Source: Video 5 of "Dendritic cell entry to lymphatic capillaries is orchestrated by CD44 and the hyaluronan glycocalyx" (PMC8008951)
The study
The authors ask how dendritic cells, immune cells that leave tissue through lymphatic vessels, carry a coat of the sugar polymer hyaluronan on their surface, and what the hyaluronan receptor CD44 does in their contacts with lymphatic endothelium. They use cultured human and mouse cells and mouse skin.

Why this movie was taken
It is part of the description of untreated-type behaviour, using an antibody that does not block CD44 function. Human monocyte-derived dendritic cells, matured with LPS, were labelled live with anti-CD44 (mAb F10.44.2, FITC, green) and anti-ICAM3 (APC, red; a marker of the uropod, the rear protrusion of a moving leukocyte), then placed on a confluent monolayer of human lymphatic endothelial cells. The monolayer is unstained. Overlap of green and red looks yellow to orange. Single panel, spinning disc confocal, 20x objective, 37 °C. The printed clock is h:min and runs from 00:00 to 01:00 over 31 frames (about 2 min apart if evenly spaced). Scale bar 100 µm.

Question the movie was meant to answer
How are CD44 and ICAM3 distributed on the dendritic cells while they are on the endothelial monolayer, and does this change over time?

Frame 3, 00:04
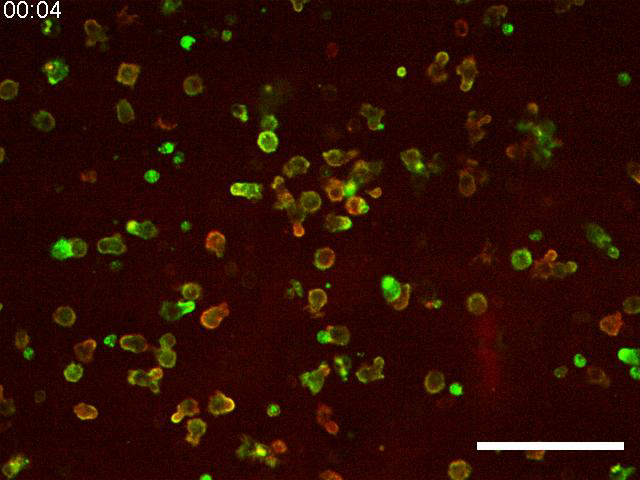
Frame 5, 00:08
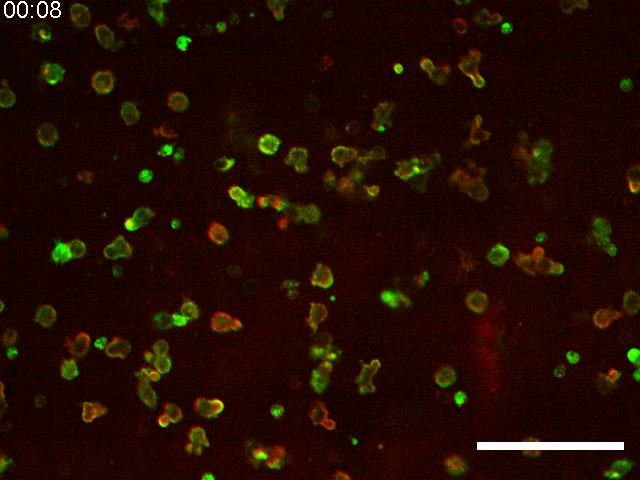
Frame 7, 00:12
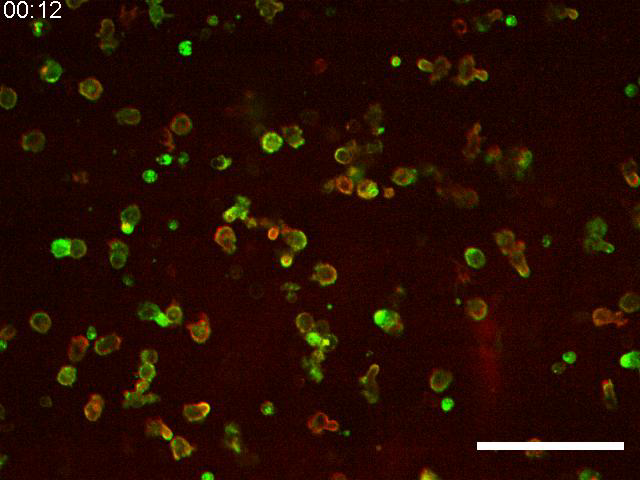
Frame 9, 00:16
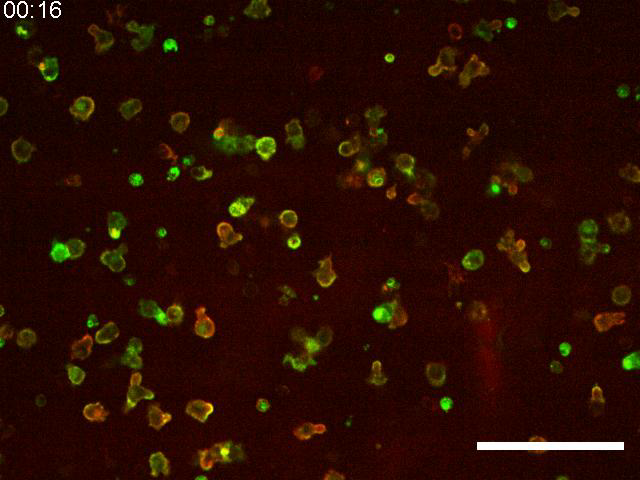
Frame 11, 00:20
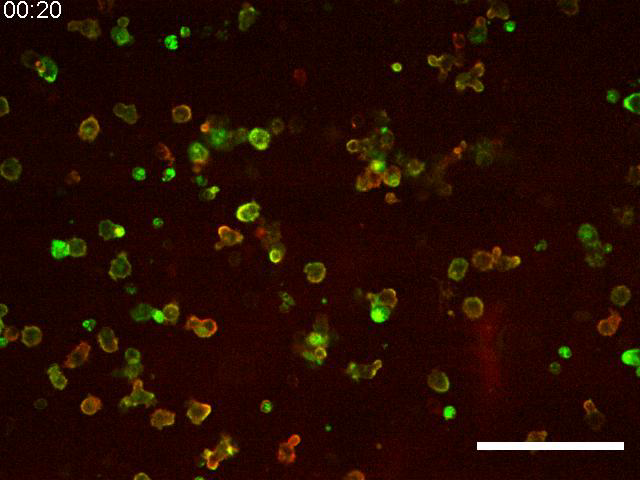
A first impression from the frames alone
One uropod stays almost fixed for the hour while the rest of the cell explores around it. Frames: the CD44/ICAM3 knob stays within about 7 µm of its mean position and ends about 3 µm from where it stood at 00:02. Its dim body swings to new sides, retracts and re-spreads, while loose neighbours shift by tens of micrometres. Known: dendritic cells have been described as attaching to lymphatic endothelium by the uropod before the front searches for junctions. Inference: the knob may be a load-bearing anchor, possibly through CD44-held hyaluronan and LYVE-1, rather than a rear waiting to be retracted. A cell resting in a dip of the monolayer could look similar.

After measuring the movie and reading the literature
Dendritic cell held by its tail while searching
One dendritic cell, out of about thirteen followed in this movie, keeps its CD44-rich tail knob within 7 micrometres of the same spot for an hour while its body swings around it, which fits the tail-first attachment the authors already describe but is not typical of the cells here.

First, what is missing. The monolayer is unstained, there is one optical plane, and nothing was pulled, sheared or blocked, so adhesion of this knob cannot be tested here. The test that could be run, whether other knobs behave alike, came out against a general claim: of about 13 distinct knobbed cells followed by eye for up to 20 minutes, this is the only clear case. The next best is weak, with knob scatter 4.7 µm against body 5.8 µm.

For this one cell the observation is sound. The double-labelled knob has an RMS scatter of 3.1 µm over the hour, never strays more than 6.8 µm from its mean, and at 01:00 is 2.6 µm from where it was at 00:02. Its body scatters 7.2 µm and the farthest tip 14.5 µm, and the body swings through a wide arc. The stillest point along the cell is the knob. An unseeded tracker agrees. The knob carries about twofold ICAM3 and 1.45-fold CD44 over the body, so by its markers it is a uropod, though the CD44 excess fades late.

The likeliest reading is a uropod attached to the endothelium while the front searches, about 65%. One cell in Video 2 supports it: a LYVE-1-rich pole stays nearly in place for about ten minutes while a fan of protrusions sweeps round. But that pole moved several micrometres first and crept later, and its centroid was no steadier than the cell's. Trapping remains open, because a round cell without a knob is stiller still (RMS 2.0 µm). In Video 6 a knob stuck to another cell travelled about 28 µm. The blocking-antibody movies have no uropod marker and too few sharp cells to show absence; in Video 4 one cell stays at one site for over twenty minutes. A CD44-hyaluronan-LYVE-1 hold in this cell is therefore an idea, not a result, and 'load-bearing' is untested.

The source paper already says it in words: cells adhere to a LYVE-1 cluster by one pole, then probe, and the CD44-rich uropod is the primary adhesive interface, citing Videos 5 and 6. Figures 3, 4, 5 and S5 show staining, whole-cell tracks and fixed cups, but no uropod track. The nearest other paper, the review PMC8393520, states attachment by the uropod followed by exploration of the surface.

What is left is a measurement of one cell, and a count suggesting that fixed uropods are uncommon in this movie. I score it low.

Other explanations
1. Passive trapping of the knob in a dip, at a junction or on debris: about 20%. For: a round cell touching a bright green cell is stiller without any knob (RMS 2.0 µm), and fixed knobs are rare, as local traps would give. Against: trapping would more naturally hold the cell body than a thin knob.
2. A non-migrating cell with a stable rear and no special hold: about 10%. For: no net translocation; with about 13 knobbed cells, picking the stillest exaggerates the effect. Against: body and front reorient widely round the knob for 31 frames.
3. Partial transmigration with the rear caught in the monolayer: about 5%. For: rear detachment is a late regulated step in extravasation (abstracts only). Against: knob and body stay in focus together throughout. No z-stack.
4. Drift or tracking artefact: not supported. The unseeded tracker agrees, and other cells move while this knob does not.
Integrins or other adhesion molecules in place of CD44-hyaluronan-LYVE-1 are a rival on molecule only and cannot be separated here.

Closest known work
PMC8393520 (review, opened) is nearest outside the source: DCs attach by the posterior pole or uropod, then extend the leading edge to explore for junctions. Same behaviour in words; no position measurement.
PMC8008951 (source, opened): same behaviour in words, with LYVE-1 imaged under another cell.
PMC11926218 (opened): CD44 cap at the DC uropod and a model of hyaluronan unbinding from LYVE-1 there.
PMC10431918 and PMC13694715 (not opened; openings seen): uropod detachment in leukocytes leaving blood vessels.
Left as new: the measured positions of one knob over an hour, and the count showing that such fixed knobs are uncommon in this movie.

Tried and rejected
Generality: rejected for this movie. About 1 of 13 followed knobbed cells has a clearly fixed knob; the next best has knob 4.7 against body 5.8 µm and 12.4 µm net; the clearest V6 knob, stuck to a neighbour, moved about 28 µm by frame 20 (later frames unreliable as the cell leaves the crop); the knob near (430, 60) wanders.
V2 pole steadier than its cell: not supported by the centroid measure (5.9 vs 5.5 µm overall; 3.6 vs 2.3 µm for frames 40 to 120); only the visual stretch from 04:00 to 15:00 supports it, and a second cell passes.
Knob as uniquely still: rejected, a round cell is stiller.
CD44 block movies: cannot decide; the DC that stays at one site in V4 goes mildly against a strict CD44 requirement.

